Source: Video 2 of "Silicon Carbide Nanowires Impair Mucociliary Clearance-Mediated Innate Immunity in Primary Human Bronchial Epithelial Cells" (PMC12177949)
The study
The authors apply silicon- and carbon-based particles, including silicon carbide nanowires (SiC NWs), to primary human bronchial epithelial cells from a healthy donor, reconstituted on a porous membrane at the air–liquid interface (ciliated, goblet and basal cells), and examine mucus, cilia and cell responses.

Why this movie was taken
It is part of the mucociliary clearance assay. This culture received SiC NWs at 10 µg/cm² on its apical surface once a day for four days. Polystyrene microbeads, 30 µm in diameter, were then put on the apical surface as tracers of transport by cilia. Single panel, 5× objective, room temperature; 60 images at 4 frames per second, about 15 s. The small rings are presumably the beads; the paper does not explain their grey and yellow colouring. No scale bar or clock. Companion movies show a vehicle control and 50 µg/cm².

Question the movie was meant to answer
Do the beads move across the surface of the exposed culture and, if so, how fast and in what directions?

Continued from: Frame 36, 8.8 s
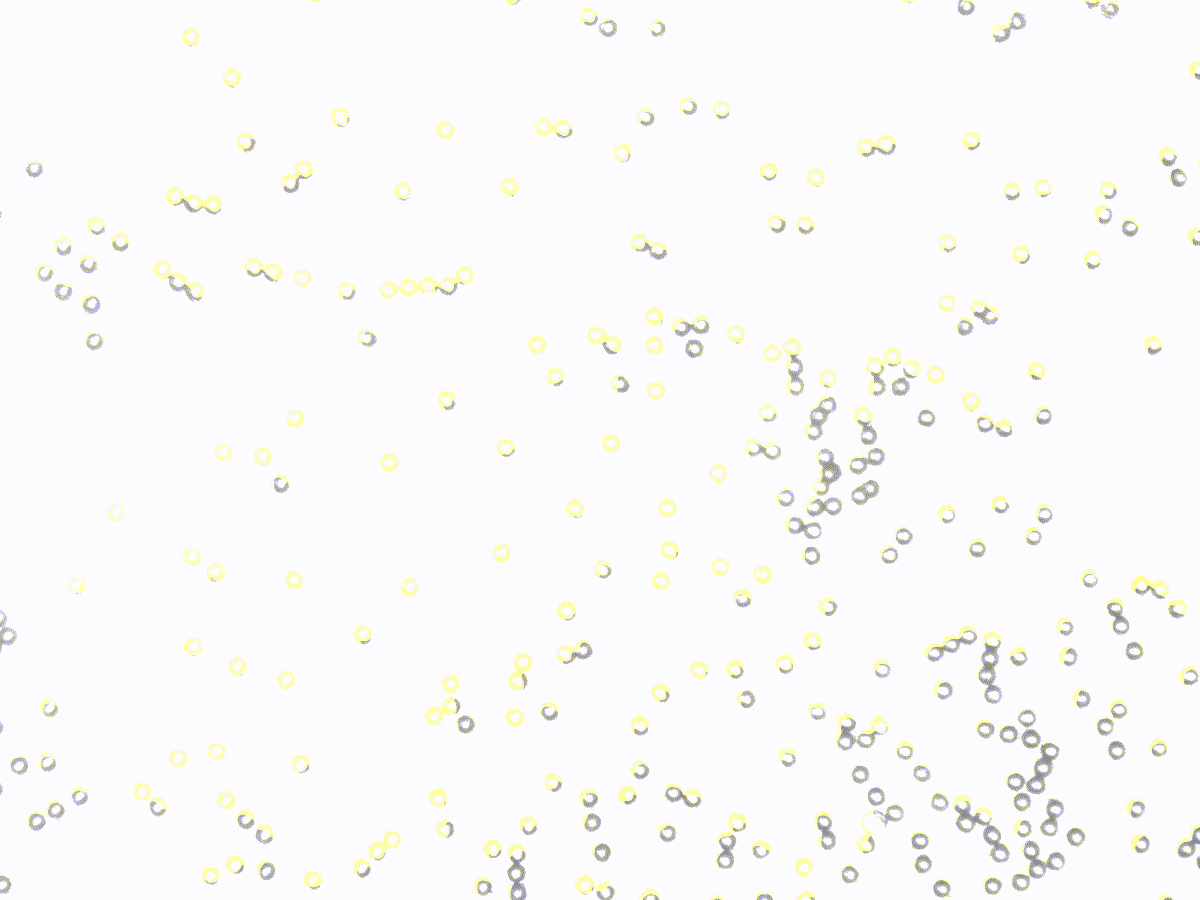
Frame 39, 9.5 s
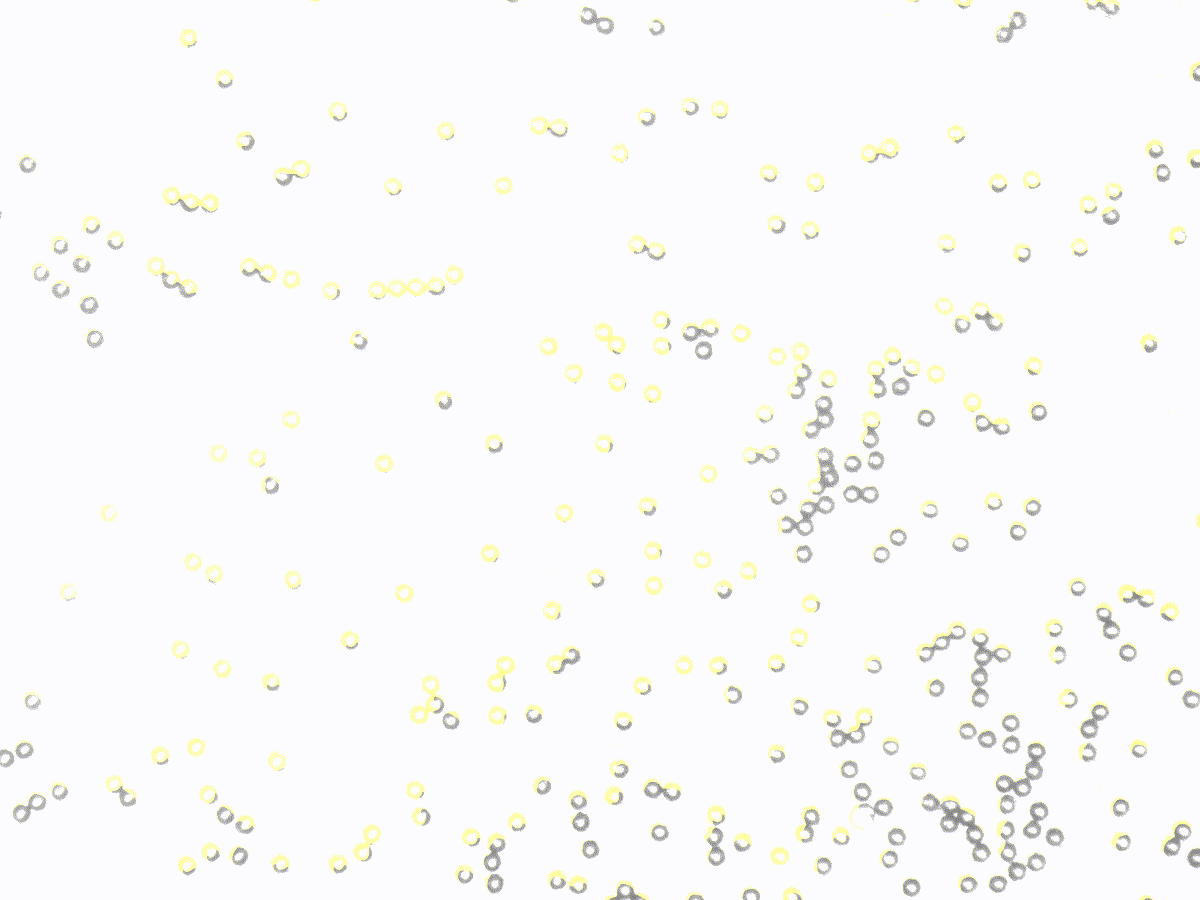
The leftward flow is still gaining, in the lower half and in the upper right's return stream, where beads now make about 30 µm/s against 20 at the start. In that return stream, neighbours differ at almost the scale of one bead. One bead stays nearly in place, edging slightly right, while two just over a bead diameter below it move left at roughly 35 µm/s and others around it also go left. Opposing patches many cells wide do not easily explain so local a contrast. That bead is probably held by stickier mucus or riding at another depth.

At the large cluster, upper beads still move right and lower ones left, with little motion between, so this is probably where opposing flows balance. The overlapped pair in the right column finishes turning horizontal and opens side by side, while a touching pair just above parts.

In the crowded corner, a faster bead catches the slower column ahead and touches it; the corner now moves at about 37 µm/s, twice its early pace. The three stalled beads on the left remain almost still, and the lower left reaches about 70 µm/s.

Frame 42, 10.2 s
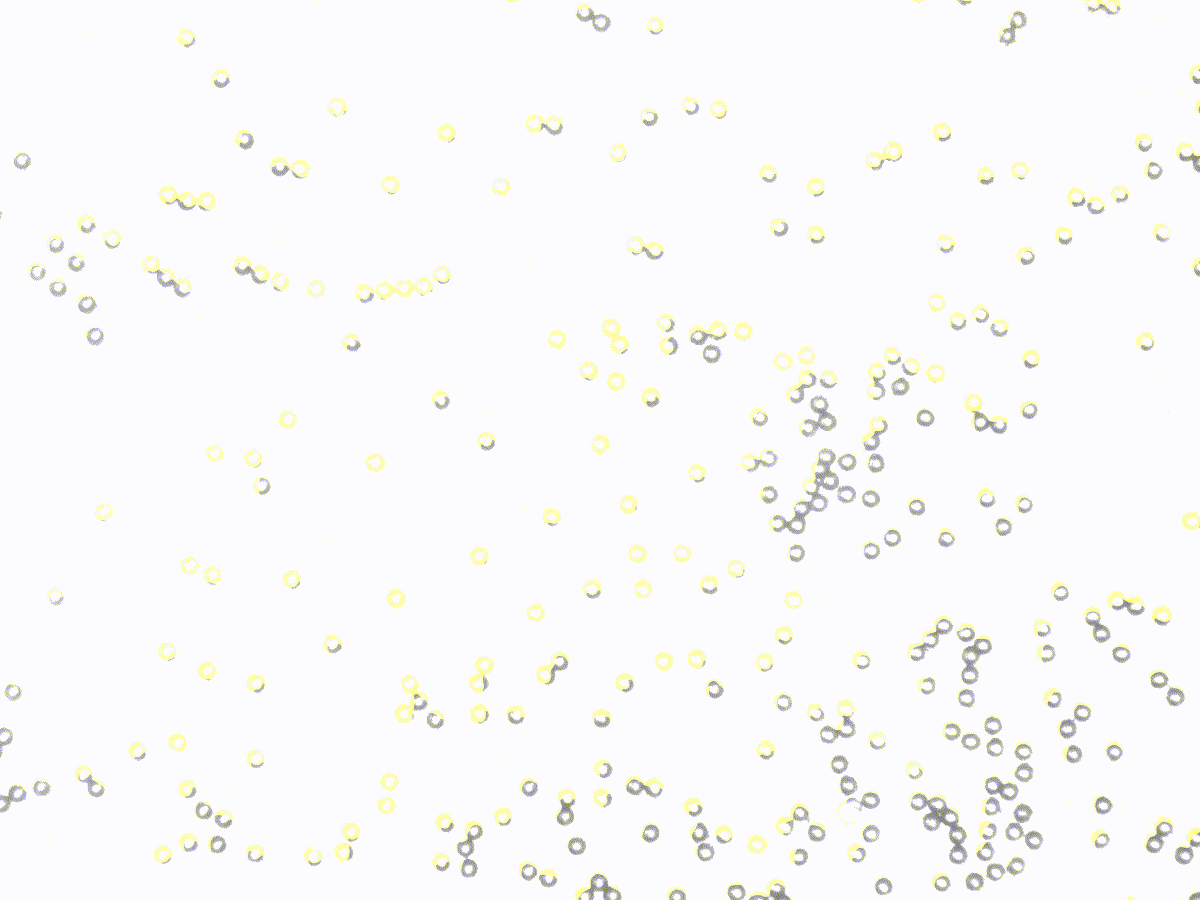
In the upper right's leftward return stream, some beads now move against their neighbours. The bead I called probably held by stickier mucus at 9.5 s keeps edging right at 10–15 µm/s as two beads below it slip left. Another bead lower down also edges right, and near it a small chain opens as its ends go opposite ways. Sticking alone would not drive beads backward, so counterflow at different depths, or small patches of opposing cilia, now looks more likely.

In the upper left, the row of five moves left at about 25 µm/s, roughly double its pace at 8.0 s, on a stretch where the same beads ran right at the start, and it gains on slower beads ahead. The rightward stream meanwhile has slowed to about 14 µm/s and now occupies only the part nearest the large cluster. In the lower left, the lower bead of a vertical pair draws ahead of its partner at about 70 µm/s. At the large cluster, a touching pair parts. Leftward flow is thus spreading at the expense of rightward flow, whether from stronger ciliary drive or a fading initial disturbance.

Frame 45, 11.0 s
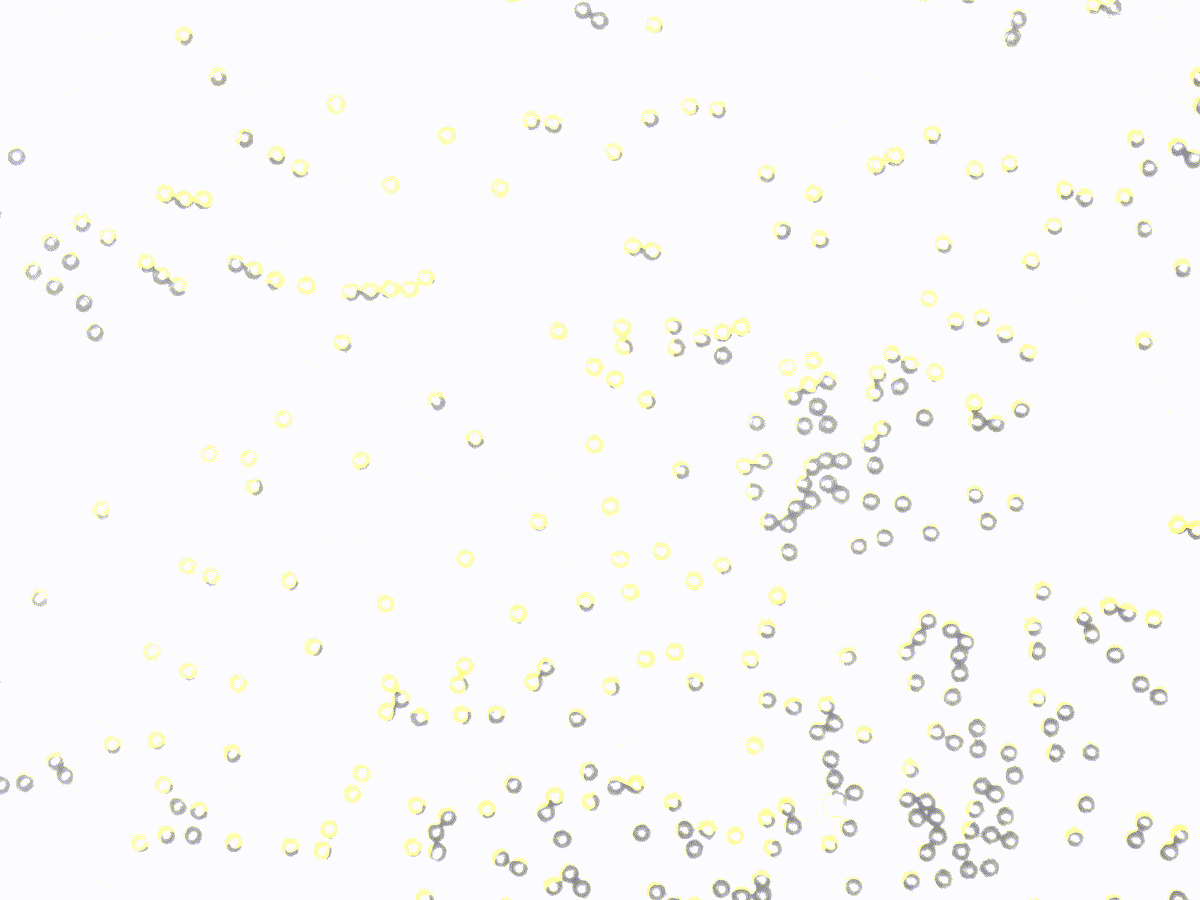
The counterflow in the upper right now has a consistent direction. The bead edging right at 10.2 s continues and widens the gap from the pair moving left beside it. Two others farther down also move right and downward while nearby beads slip left and upward. That is the upper-centre stream's heading, so its fluid may extend into the return stream at another depth. Small patches of opposing cilia remain possible.

At the large cluster, the overlapped beads fan out. One slips left into an arching chain, while a bead from the right closes onto the chain's top and another onto a bead left behind, forming a separate pair. Shear thus breaks and makes contacts together.

The row of five in the upper left, now at about 30 µm/s and still accelerating, gains on slower beads ahead. In the lower left the leaders run at roughly 70 µm/s, while the three stalled beads barely move. The lower half as a whole now moves about twice as fast as at 2 s, so the slow patch stands out more, from differences in drive, drag or cancelling flow.

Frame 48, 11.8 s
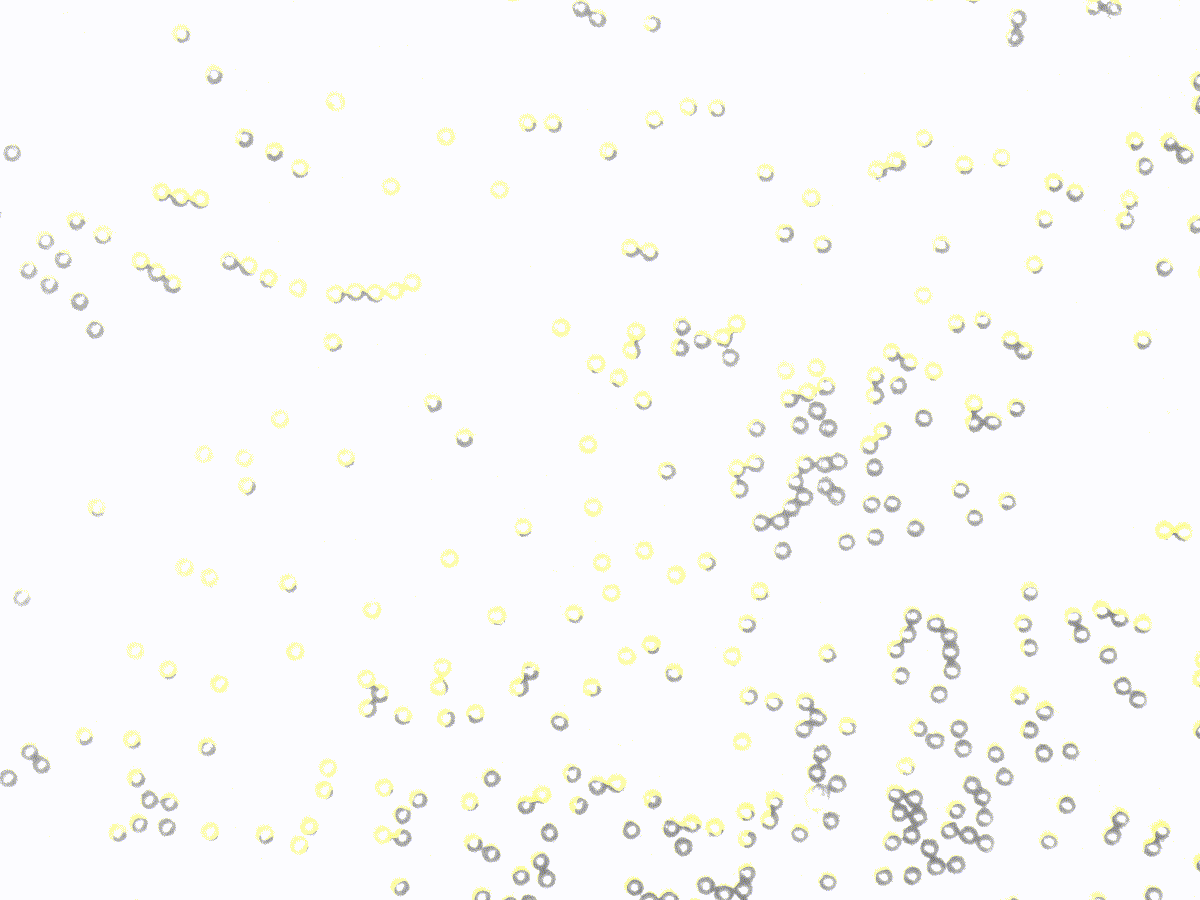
Beads now steer around the slow patch on the left. Beads approaching the three stalled ones travel left at about 30 µm/s but veer downward, while those in the lower left angle upward, so the two sets converge toward a faster lane running about 75 µm/s at its peak. A bead beyond the stalled trio also moves left, at nearly 40. The slow area is therefore limited, and the surface fluid probably detours around it; that fits a patch of weak cilia, thick mucus or cancelling flow better than a few beads individually stuck.

In the upper right, counterflow now makes contacts: a bead edging right and downward meets one slipping left, and they touch. Above them, another leftward bead slides in beneath the one edging right.

In the upper centre, a vertical pair tilts as its upper bead outruns the lower, while beads ahead stall. Below the large cluster, a leftward bead catches a nearly motionless neighbour. The leftward flow is still rising: the lower half now moves at about 42 µm/s, more than double its pace at 2 s, while few beads still travel right.

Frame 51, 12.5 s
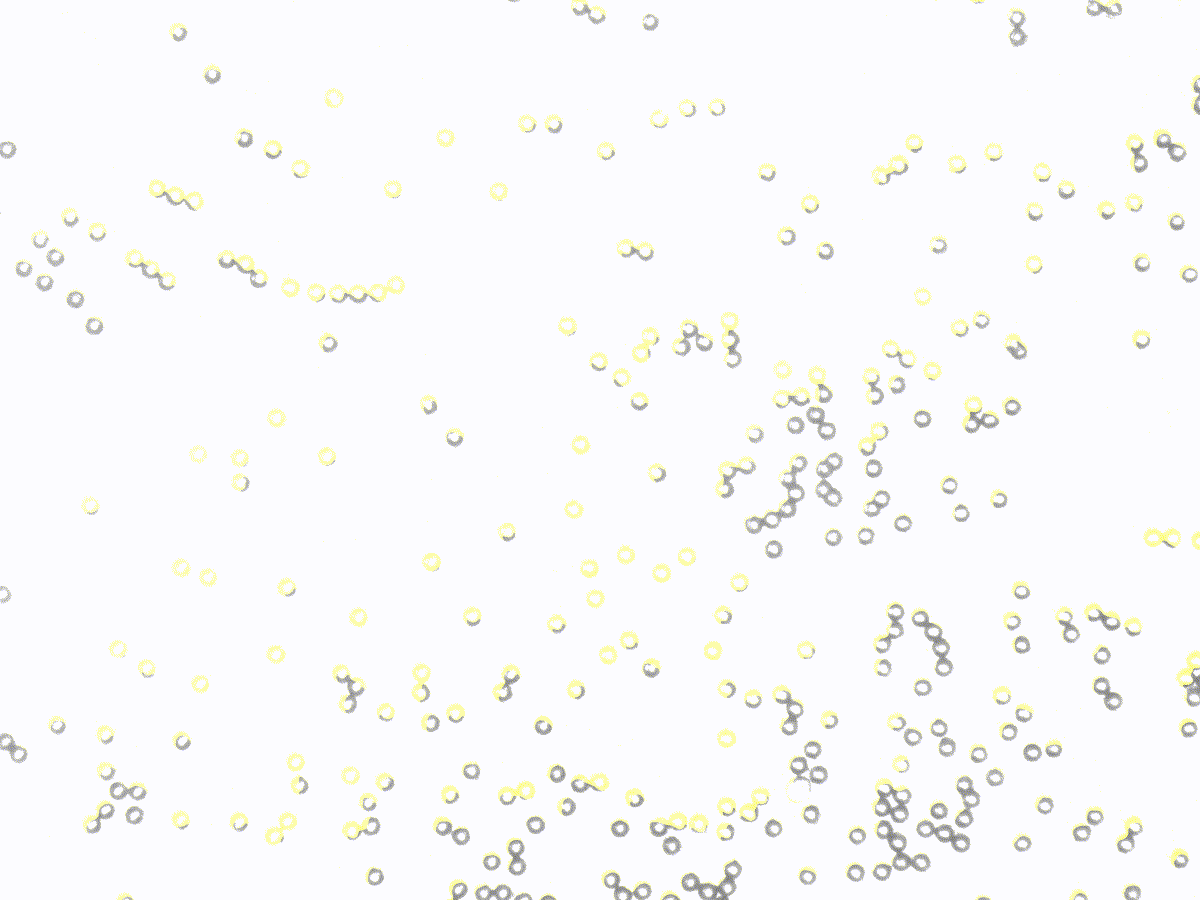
The slow patch on the left now looks larger than three beads. Below the stalled trio, three more beads creep at under 10 µm/s, so it spans some 300 µm; just beneath, beads run left at nearly 45, and in the lower left at over 70. A region that broad fits weak or misaligned cilia, thick mucus or cancelling flow better than individual sticking. My detour at 11.8 s is only partial: one bead heads almost straight toward the trio at about 35 µm/s, having sped up from under 20 at 10 s.

In the upper left, the row of five, now at about 35 µm/s, closes on slower beads ahead, three of which have come into contact.

In the upper right, the two beads that met in the counterflow have already parted in opposite directions, while above them the leftward bead now touches its neighbour. To the right of the large cluster, a trailing bead slides into overlap with its leader. Contacts remain transient, and the leftward flow around them is still edging up.

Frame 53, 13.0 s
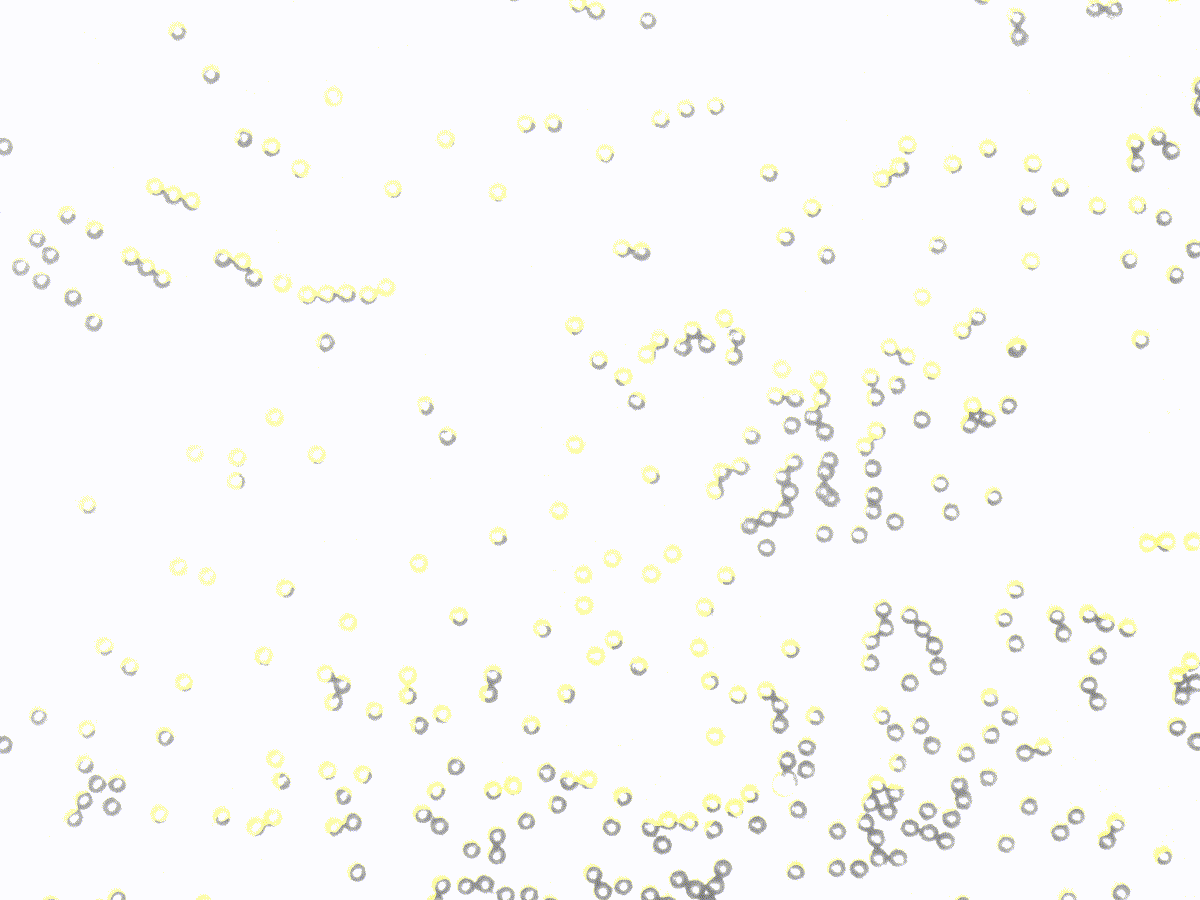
Leftward flow in the lower half stays high at about 45 µm/s, and its rise seems to be levelling off. The slow patch on the left still creeps while beads just below it run at about 40 µm/s. The bead heading toward the stalled trio still covers about 33 µm/s, almost unchanged, so it shows no sign yet of weaker drive or higher drag.

The leading end of the upper-centre stream shears: in a vertical trio, the top bead moves left as the middle one moves right. At the large cluster, two upper beads slide left and detach from a chain. To its right, the overlapped bead passes over its leader until they stand one above the other, again fitting different depths.

In the upper left, the row of five moves at about 33 µm/s and its contact extends to the front bead. Contacts therefore remain temporary.

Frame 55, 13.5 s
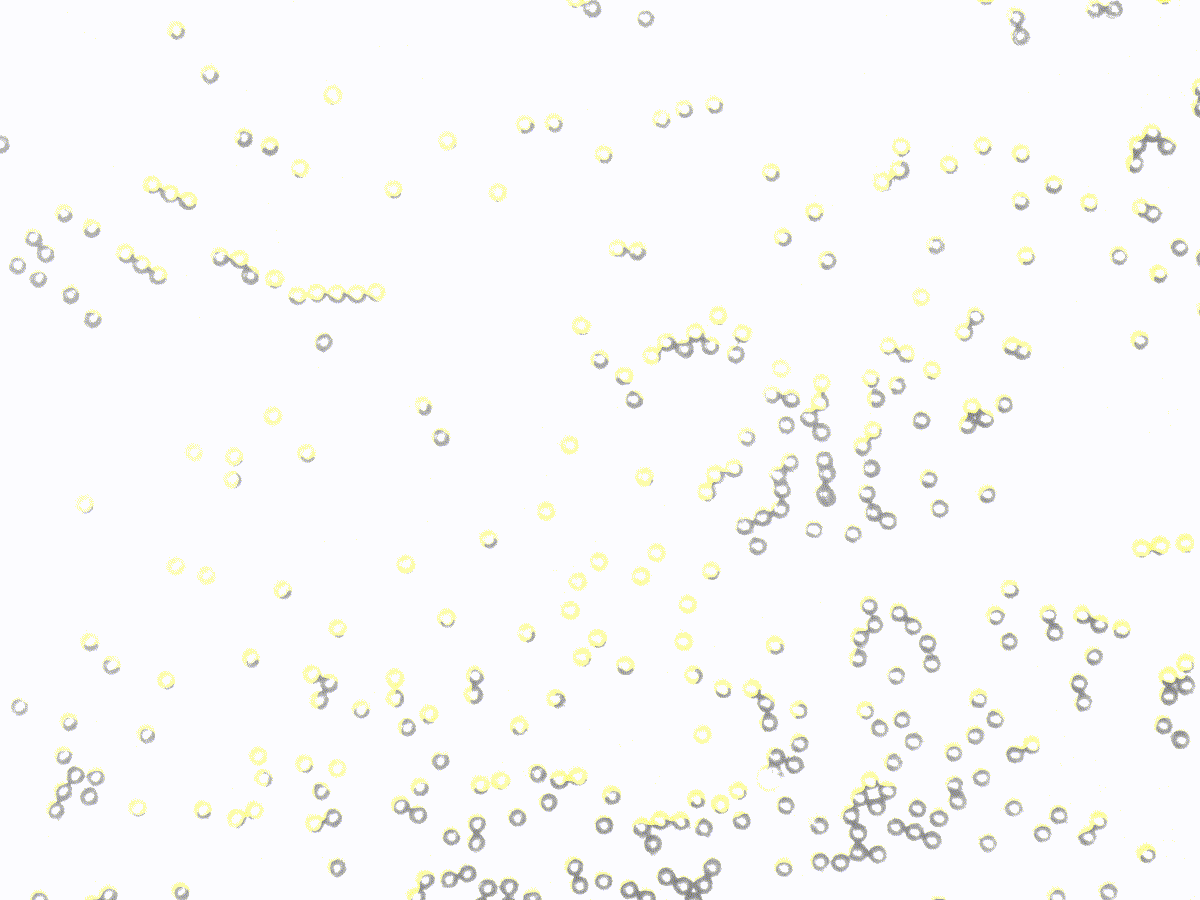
Leftward flow is strongest in the lower left, where the fastest beads reach roughly 80 µm/s. The lower part of the crowded corner also moves left at 50–60 µm/s while beads above it make 20–35. The lower part ran at only about 35 µm/s at 8.0 s and under 20 at 2 s, and because this is the same place, flow there has truly sped up; stronger ciliary beat, thinner mucus or changing liquid flow could each do this.

Opposed flow still makes and breaks contacts. In the upper right, a leftward bead meets one edging right and downward, while to the right of the large cluster the overlapped pair opens until its beads just touch, one above the other, and a newcomer slides left against the lower one.

The bead nearing the stalled trio holds about 30 µm/s, so it has not visibly entered a slower region.

